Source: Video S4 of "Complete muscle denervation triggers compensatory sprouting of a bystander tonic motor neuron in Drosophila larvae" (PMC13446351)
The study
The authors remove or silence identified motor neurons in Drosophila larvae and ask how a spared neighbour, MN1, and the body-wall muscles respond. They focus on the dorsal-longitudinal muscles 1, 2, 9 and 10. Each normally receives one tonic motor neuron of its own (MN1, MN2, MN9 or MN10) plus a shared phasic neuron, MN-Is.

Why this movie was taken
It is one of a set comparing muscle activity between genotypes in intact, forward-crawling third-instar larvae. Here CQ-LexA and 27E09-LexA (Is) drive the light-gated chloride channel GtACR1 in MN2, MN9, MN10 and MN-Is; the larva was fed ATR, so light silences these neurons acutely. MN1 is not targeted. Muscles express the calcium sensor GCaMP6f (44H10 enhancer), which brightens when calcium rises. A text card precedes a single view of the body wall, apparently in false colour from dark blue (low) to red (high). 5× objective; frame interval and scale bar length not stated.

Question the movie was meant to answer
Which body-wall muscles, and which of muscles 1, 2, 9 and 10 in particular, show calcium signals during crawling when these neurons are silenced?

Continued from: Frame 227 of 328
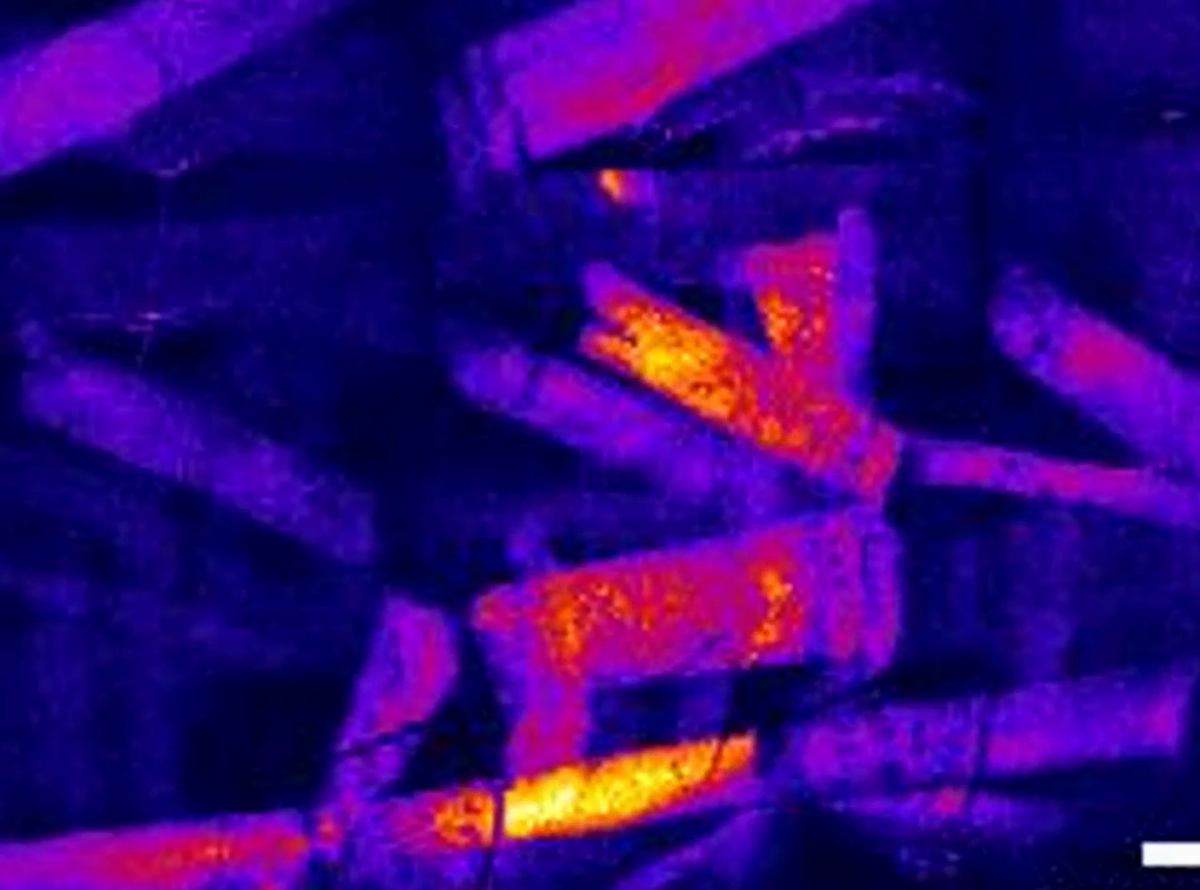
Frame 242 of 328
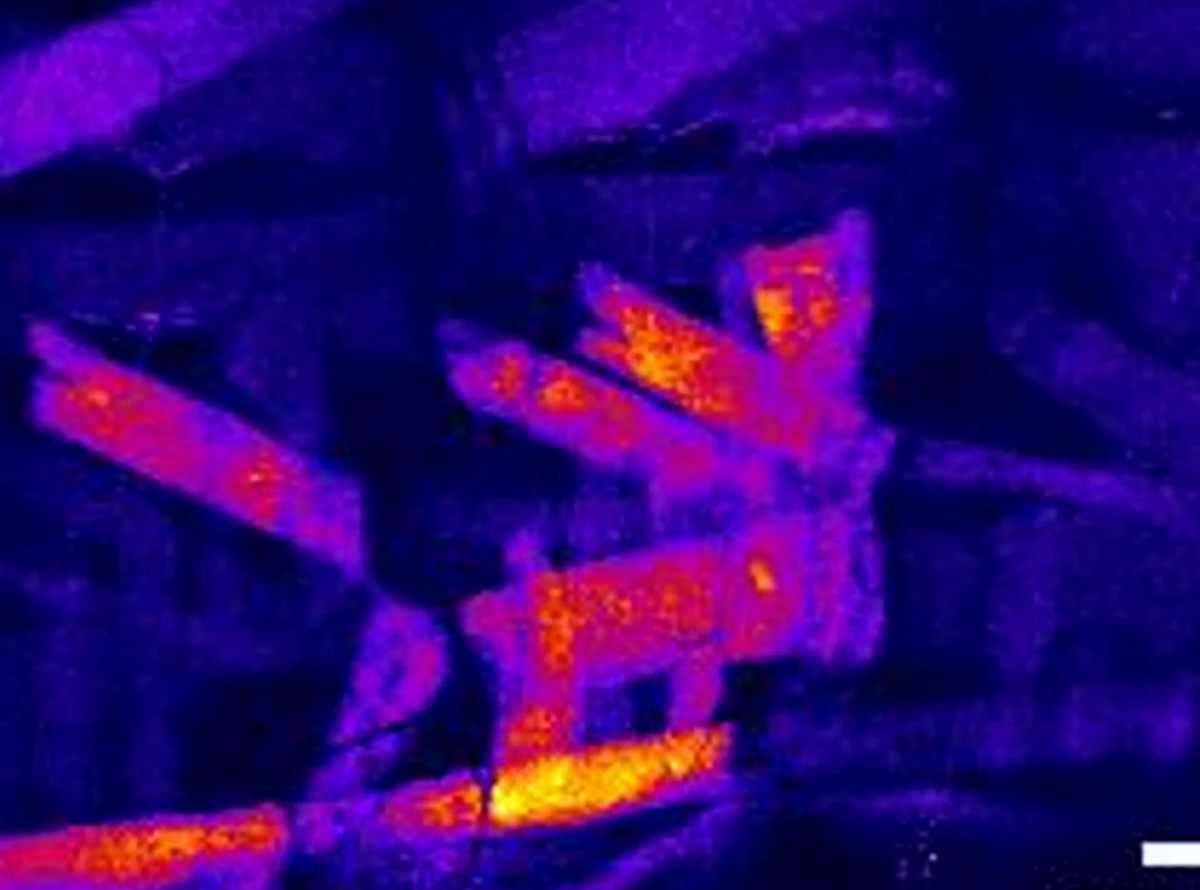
The wave moves on a segment: the neighbour relaxes, the middle segment's dorsal muscles recover, and the farthest segment gains calcium. The fibre I take to be the middle segment's muscle 1 falls steadily to low GCaMP6f signal, and muscle 10's weak transient ends, with no late rise in muscle 2 or 9. Muscle 1's farthest-segment counterpart holds a moderate plateau, again beside dark territory, so selective recruitment persists there.

The middle segment's ventral longitudinal and oblique fibres remain high as muscle 1 recovers, so muscle 1's activity ends earlier. It also began before them, so its whole burst is shifted early rather than simply cut short. Loss of MN-Is drive could contribute, but one wave cannot show this.

The middle segment's second oblique fibre jumps abruptly, then declines. The farthest segment's first oblique, counterpart of the middle segment's earlier one, climbs gradually and is brightest at the end, while no counterpart of the second oblique has appeared there yet. Each pool is thus recruited in sequence from segment to segment. In the neighbour, ventral longitudinal, oblique and lateral fibres all fade, consistent with calcium being cleared as motor drive stops.

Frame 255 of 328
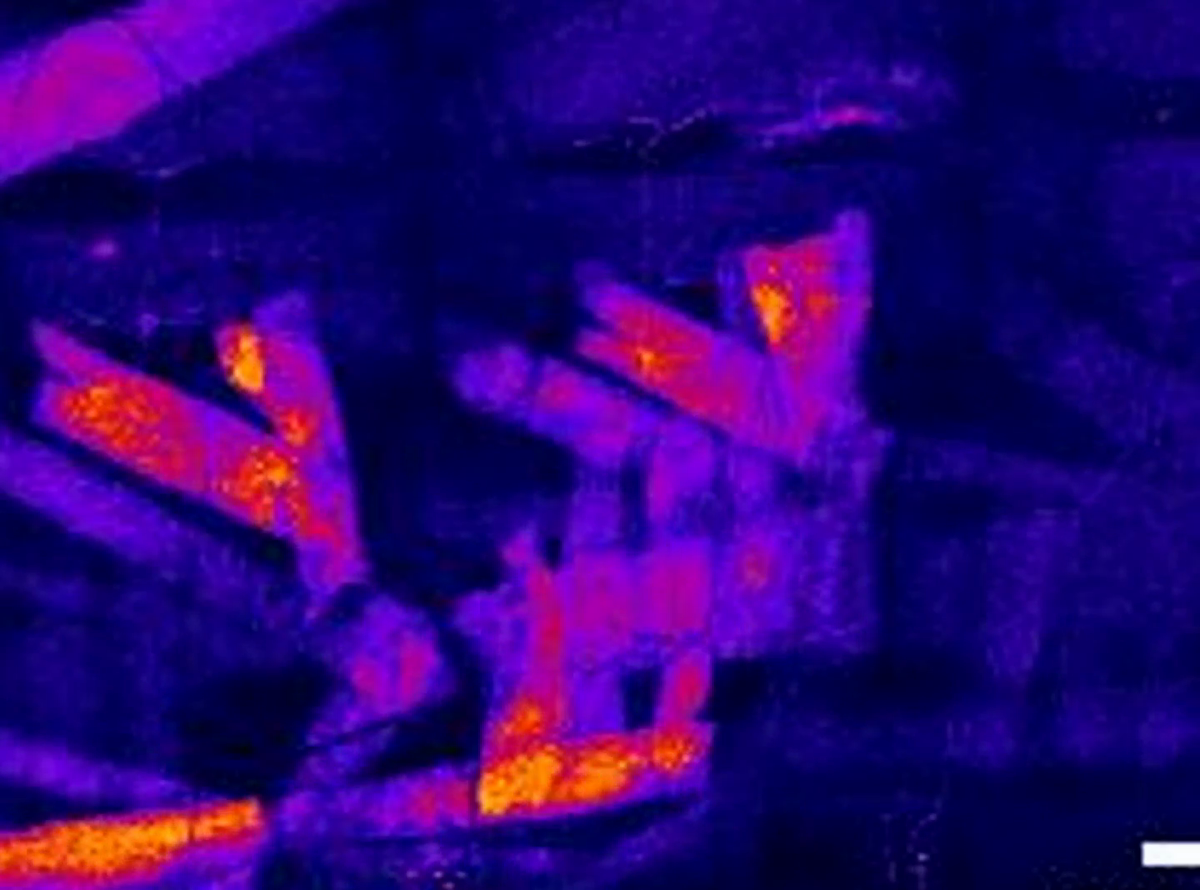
The wave is settling into the farthest segment, and the middle segment is clearing calcium muscle by muscle. The fibre I take to be the middle segment's muscle 1 fades almost to baseline. Its farthest-segment counterpart brightens slightly late on, while the exposed territories of muscles 2, 9 and 10 below it stay dark, apart from a tiny spot too local to be fibre recruitment. This second segment strengthens the case that MN1 can drive its muscle alone while GtACR1 silences its neighbours' inputs; even the weak muscle 10 response of the middle segment is not repeated. Parts of muscles 2 and 9 hidden behind muscle 1 could still differ.

In the farthest segment, the oblique fibre climbs further, a steeper partner rises from near-dark to high, and another oblique fibre appears only at the end. The first two echo a pair already active in the middle segment, so the same motor programme is probably repeating one segment on. The farthest ventral longitudinal fibre also rises, and its inner end draws away from the middle segment, as expected if it is beginning to shorten.

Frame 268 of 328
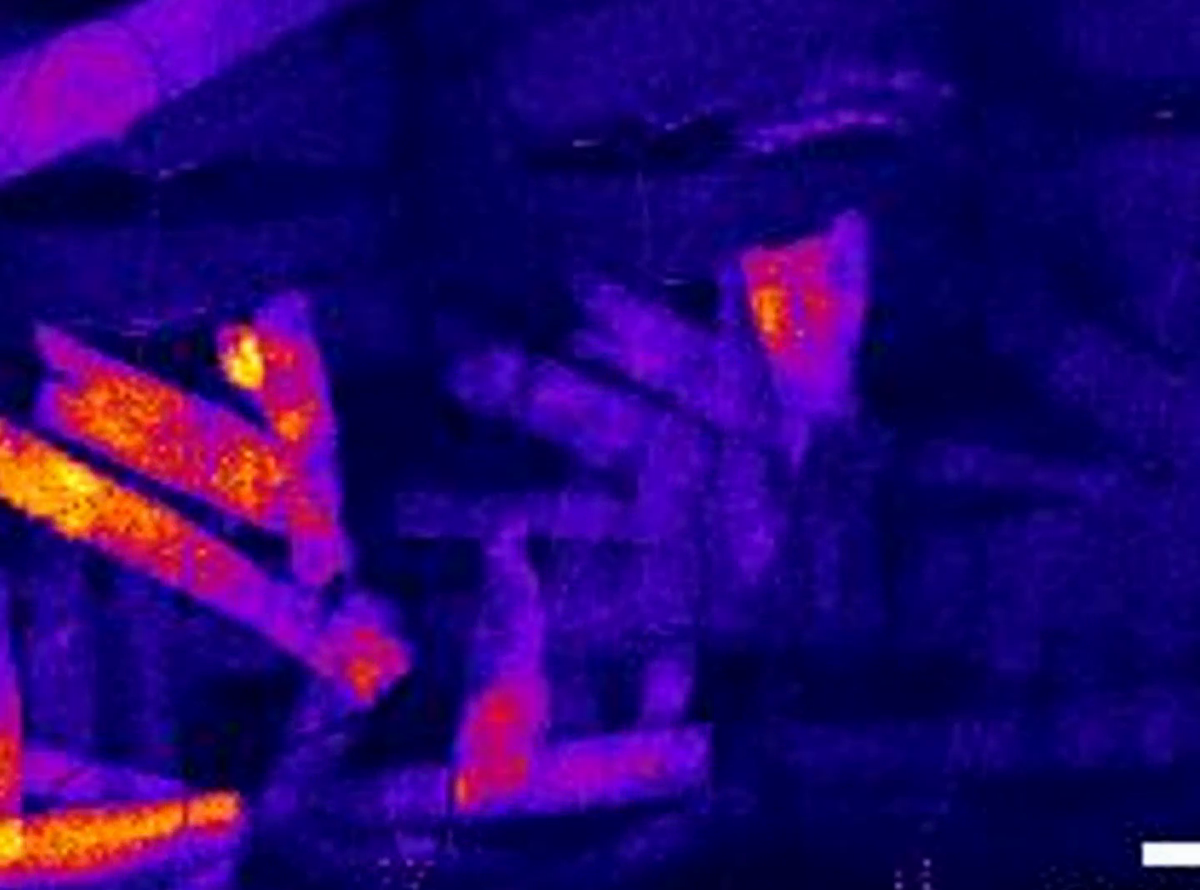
The wave's peak now sits in the farthest segment, as the middle segment clears calcium and is stretched again. The farthest segment's late oblique fibre climbs from faint to among its brightest, and its inner end draws back slightly, suggesting force follows calcium. It is the counterpart of the middle segment's second oblique, again about 30 frames behind. A transverse fibre at the edge of view joins last, fitting the lag behind the longitudinals.

The farthest ventral longitudinal fibre shortens further while its middle-segment counterpart dims steeply and lengthens toward it. Relaxation and pull from the contracting neighbour probably act together, as at the previous segment border. The middle segment's transverse and oblique fibres fade too, but its steep oblique stays high at one end, so motor pools switch off at different times.

The farthest segment's presumed muscle 1 now dips from its plateau before the oblique fibres do. The exposed territories of muscles 2, 9 and 10 have shown no recruitment, further supporting silencing there.

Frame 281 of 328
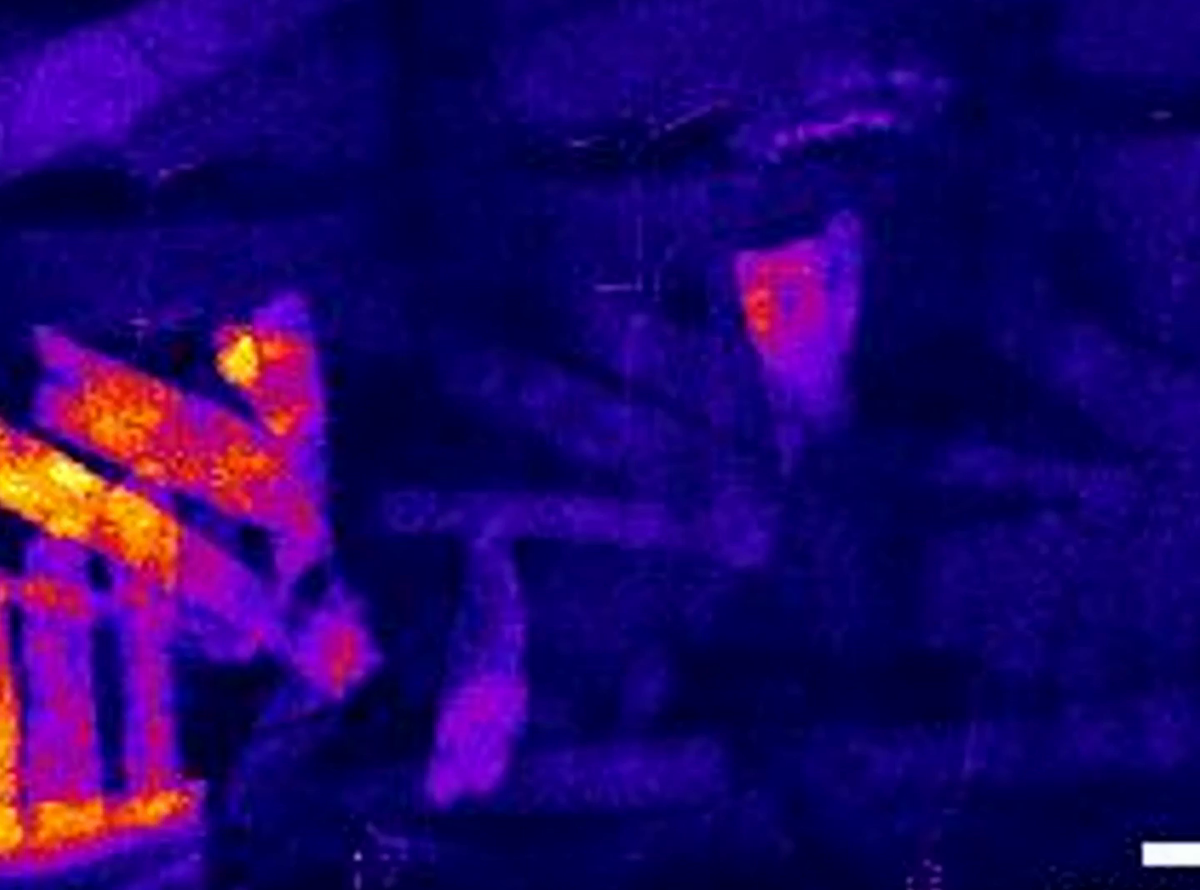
The farthest segment is switching to its transverse muscles as its dorsal activity ends. At least two parallel transverse fibres beside the earlier edge fibre climb from near-dark to clearly raised GCaMP6f, strengthening the lag behind the longitudinals. They are probably lateral transverse muscles, whose premotor drive arrives later. Where they cross the oblique fibre it looks brighter up to a sharp edge, so overlapping signals may explain that rise.

The presumed muscle 1 there falls by about half, and the exposed territories of muscles 2, 9 and 10 stay dark with no late rise. A second segment thus nears the end of its muscle 1 burst without visible recruitment of the three neighbours, supporting MN1 acting alone.

The farthest ventral longitudinal and oblique fibres still draw their inner ends outward, so force persists. In the middle segment, ventral longitudinal and oblique fibres return almost to baseline, while the steep oblique and the fibre near the segment border clear more slowly.

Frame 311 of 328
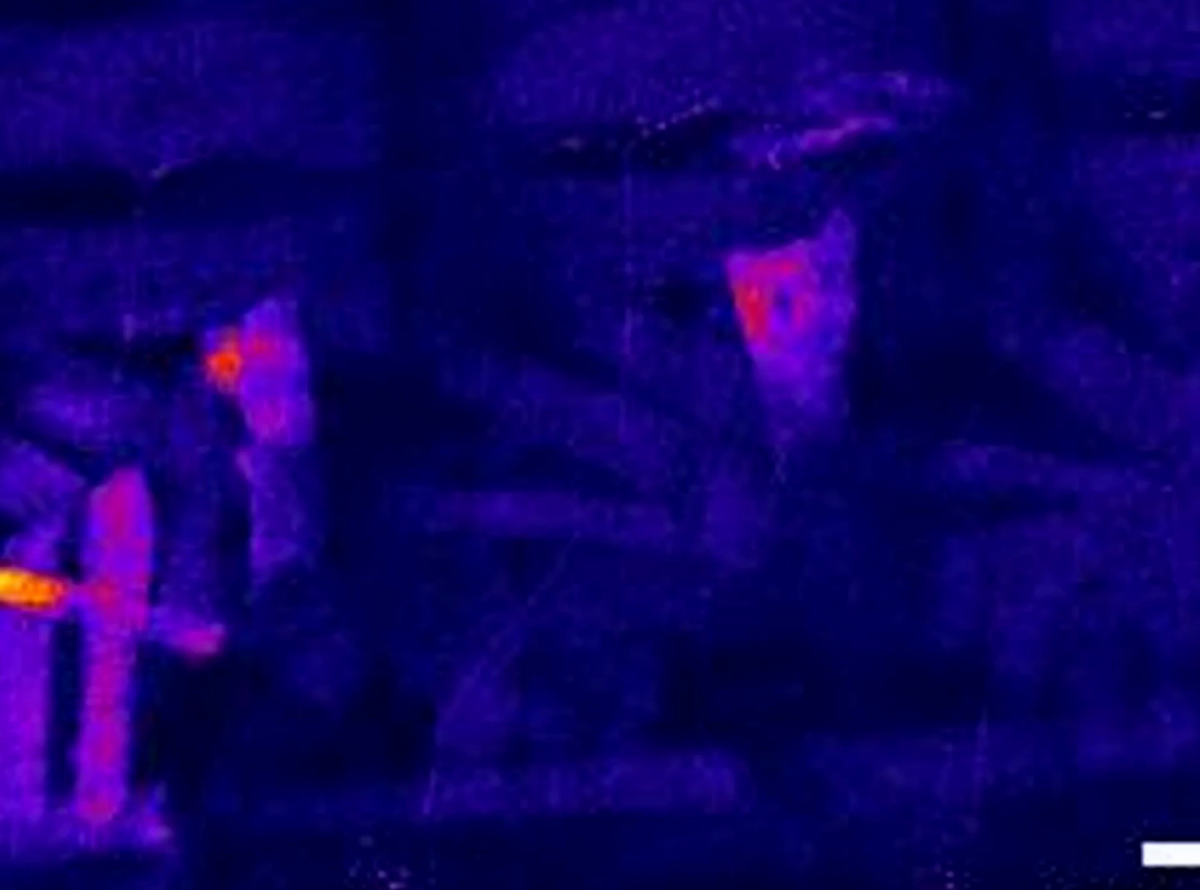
The wave is leaving the farthest segment, whose muscles clear calcium in turn, with transverse activity outlasting the longitudinals and obliques. The ventral longitudinal and oblique fibres dim steeply while the transverse fibre nearest the middle segment keeps climbing, peaks partway through, then falls. Its upper end stands alone once the oblique fades, confirming that overlap created the oblique's sharp bright edge. A lengthwise fibre crossing the transverse group stays high at the edge of view, so its pool, which I cannot identify, switches off later still.

The segment's fibres still shift outward as their calcium falls, probably through lingering force or pull from the next segment.

The presumed muscle 1 reaches baseline, and the exposed territories of muscles 2, 9 and 10 stay dark throughout, so muscle 1 was the only one of the four visibly recruited in this segment. In the middle segment, the border fibre clears but the steep oblique dims only a little; sustained drive, slow clearance or a high resting signal could each explain this.

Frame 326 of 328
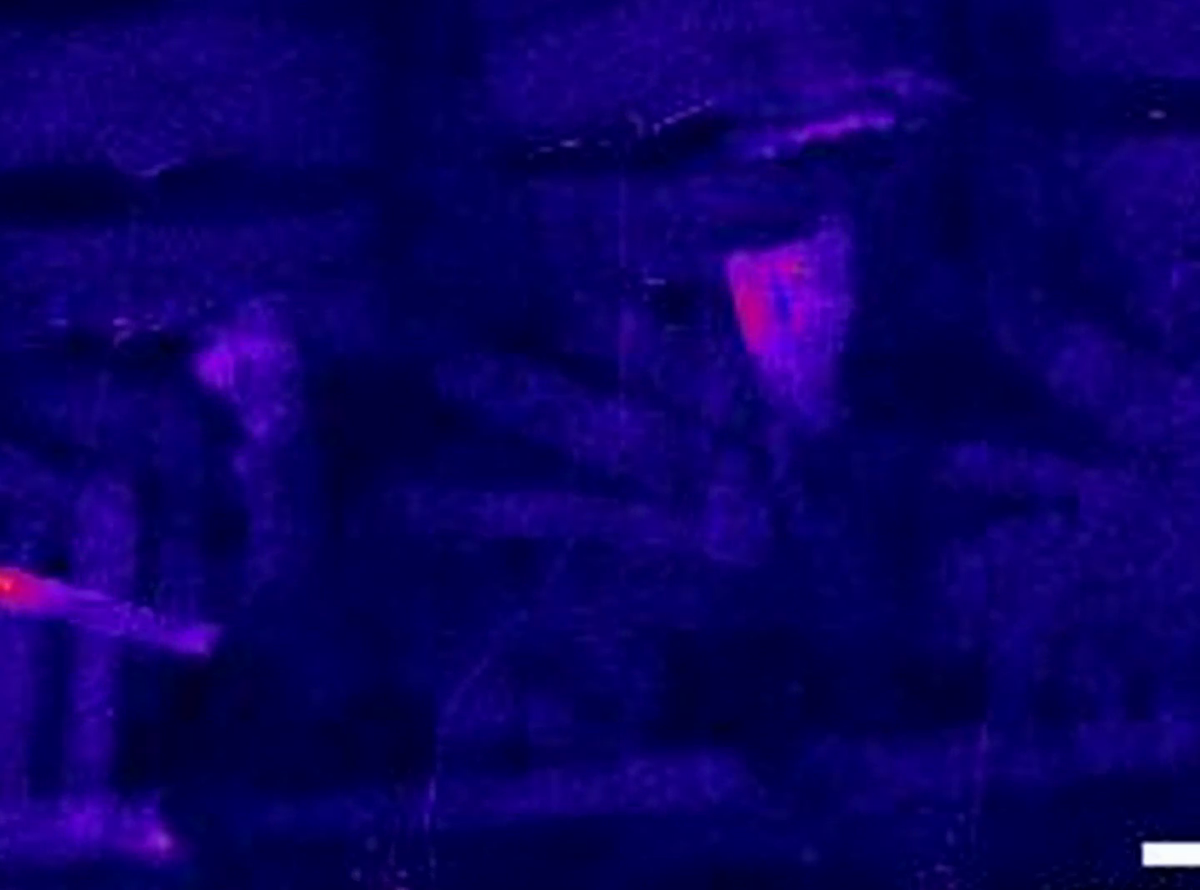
The wave's last muscle groups in the farthest segment are shutting down. The transverse fibres fade together almost to baseline, probably as motor drive ends and calcium is pumped back into the sarcoplasmic reticulum. The lengthwise fibre crossing them dims more slowly and still holds calcium toward the edge of view. Fibre positions barely change, so the strongest movement has passed.

The farthest segment's steep oblique drops from high to modest calcium, while its apparent middle-segment counterpart fades only slightly despite being recruited earlier. Both remain above their level before the wave, so slow recovery may be common to this fibre type, with local drive or clearance making the middle one slower still.

Dorsal muscles stay dark, with no late response. Across this wave, muscle 1 was strongly recruited in the middle segment and moderately in the visible part of the farthest. The exposed parts of muscles 2 and 9 stayed at baseline in both, while muscle 10 gave one weak, brief rise in the middle segment only. This supports MN1 driving its muscle alone, with nearly complete silencing of the other three; only the parts hidden behind muscle 1 remain unchecked.

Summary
Motor neurons recruit body-wall muscles segment by segment; glutamate depolarises each fibre, calcium rises, and force follows. Here GtACR1 should silence both inputs to muscles 2, 9 and 10, but leave muscle 1 its private MN1. The frame interval is unstated, so times are frame numbers. After the card and a held image (frames 47–119), calcium rose in the neighbouring segment by 127. It reached the middle segment by 168 and the farthest by about 218–227, headward if the crawl was forward. The presumed muscle 1 brightened in the middle segment (half-maximum about 170–231) and then in the farthest (about 227–279). Muscle 10 rose weakly and briefly in the middle segment only, about 175–220; exposed parts of muscles 2 and 9 did not rise. Ventral longitudinal fibres shortened after calcium rose, while relaxing neighbours lengthened. Obliques followed and lateral transverse fibres joined late; matching ventral and oblique fibres fired about 30–35 frames apart in successive segments. By 326 most fibres were near baseline, except a lengthwise fibre in the farthest segment and the steep obliques, most clearly the middle segment's. Untargeted motor pools therefore still carried the wave.

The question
Largely answered for this wave. Muscle 1 is clearly active in the middle and farthest segments, as are ventral longitudinal, oblique, lateral and transverse muscles. Muscles 2 and 9 show no rise wherever they lie clear of muscle 1. Muscle 10 is silent in the farthest segment, but in the middle one a fibre filling its outline gains about a fifth of muscle 1's signal on the colour scale, so the card's "inactive" is slightly too strong there; incomplete silencing of MN10 or MN-Is is the likeliest reason. In the study's companion movies, muscle 10's area brightens strongly in an untreated (ATR-free) larva and stays flat when MN1 is silenced as well. MN1 apparently suffices to activate its muscle. Colour scales may differ between movies, so this does not show that muscle 1's response is stronger than normal.

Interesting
1. The wave keeps transverse fibres after longitudinals although much dorsal muscle is quiet (190–311). The premotor rhythm may need little feedback from dorsal contraction; coordinated propagation is reported not to require sensory input (PMC3616270). Confidence: moderate for order, low for mechanism. Test: compare wave speed and muscle lags with and without ATR, and with proprioceptors silenced.

2. Muscle 1 fires early. In the middle segment it starts at about 168, before muscle 10 (175), the ventral longitudinal (179) and the obliques (194), and it ends before the obliques; in the farthest it again precedes the obliques, though not the ventral fibre. In the untreated companion movie, the area of muscles 1 and 9 rises about 20 frames after muscle 10 and the lateral and ventral fibres, together with the transverse fibres, and published timing also puts muscle 1 after 2 and 10 (PMC6994239, second instar). Silencing its neighbours may advance MN1 firing, or waves may simply vary. Confidence: high for the order here, low for the cause. Test: measure muscle 1 onset over many waves with and without ATR, alongside MN1 recordings.

3. The middle segment's steep oblique remains raised at 326, and its farthest-segment counterpart is also still above its pre-wave level. Similar steep fibres stay slightly raised after a wave in the companion larva whose dorsal motor neurons were ablated, so slow recovery may be a habit of this muscle rather than local damage. Confidence: high that it persists, low for why. Test: follow the fibre over several waves, with motor-neuron imaging or muscle voltage recording.

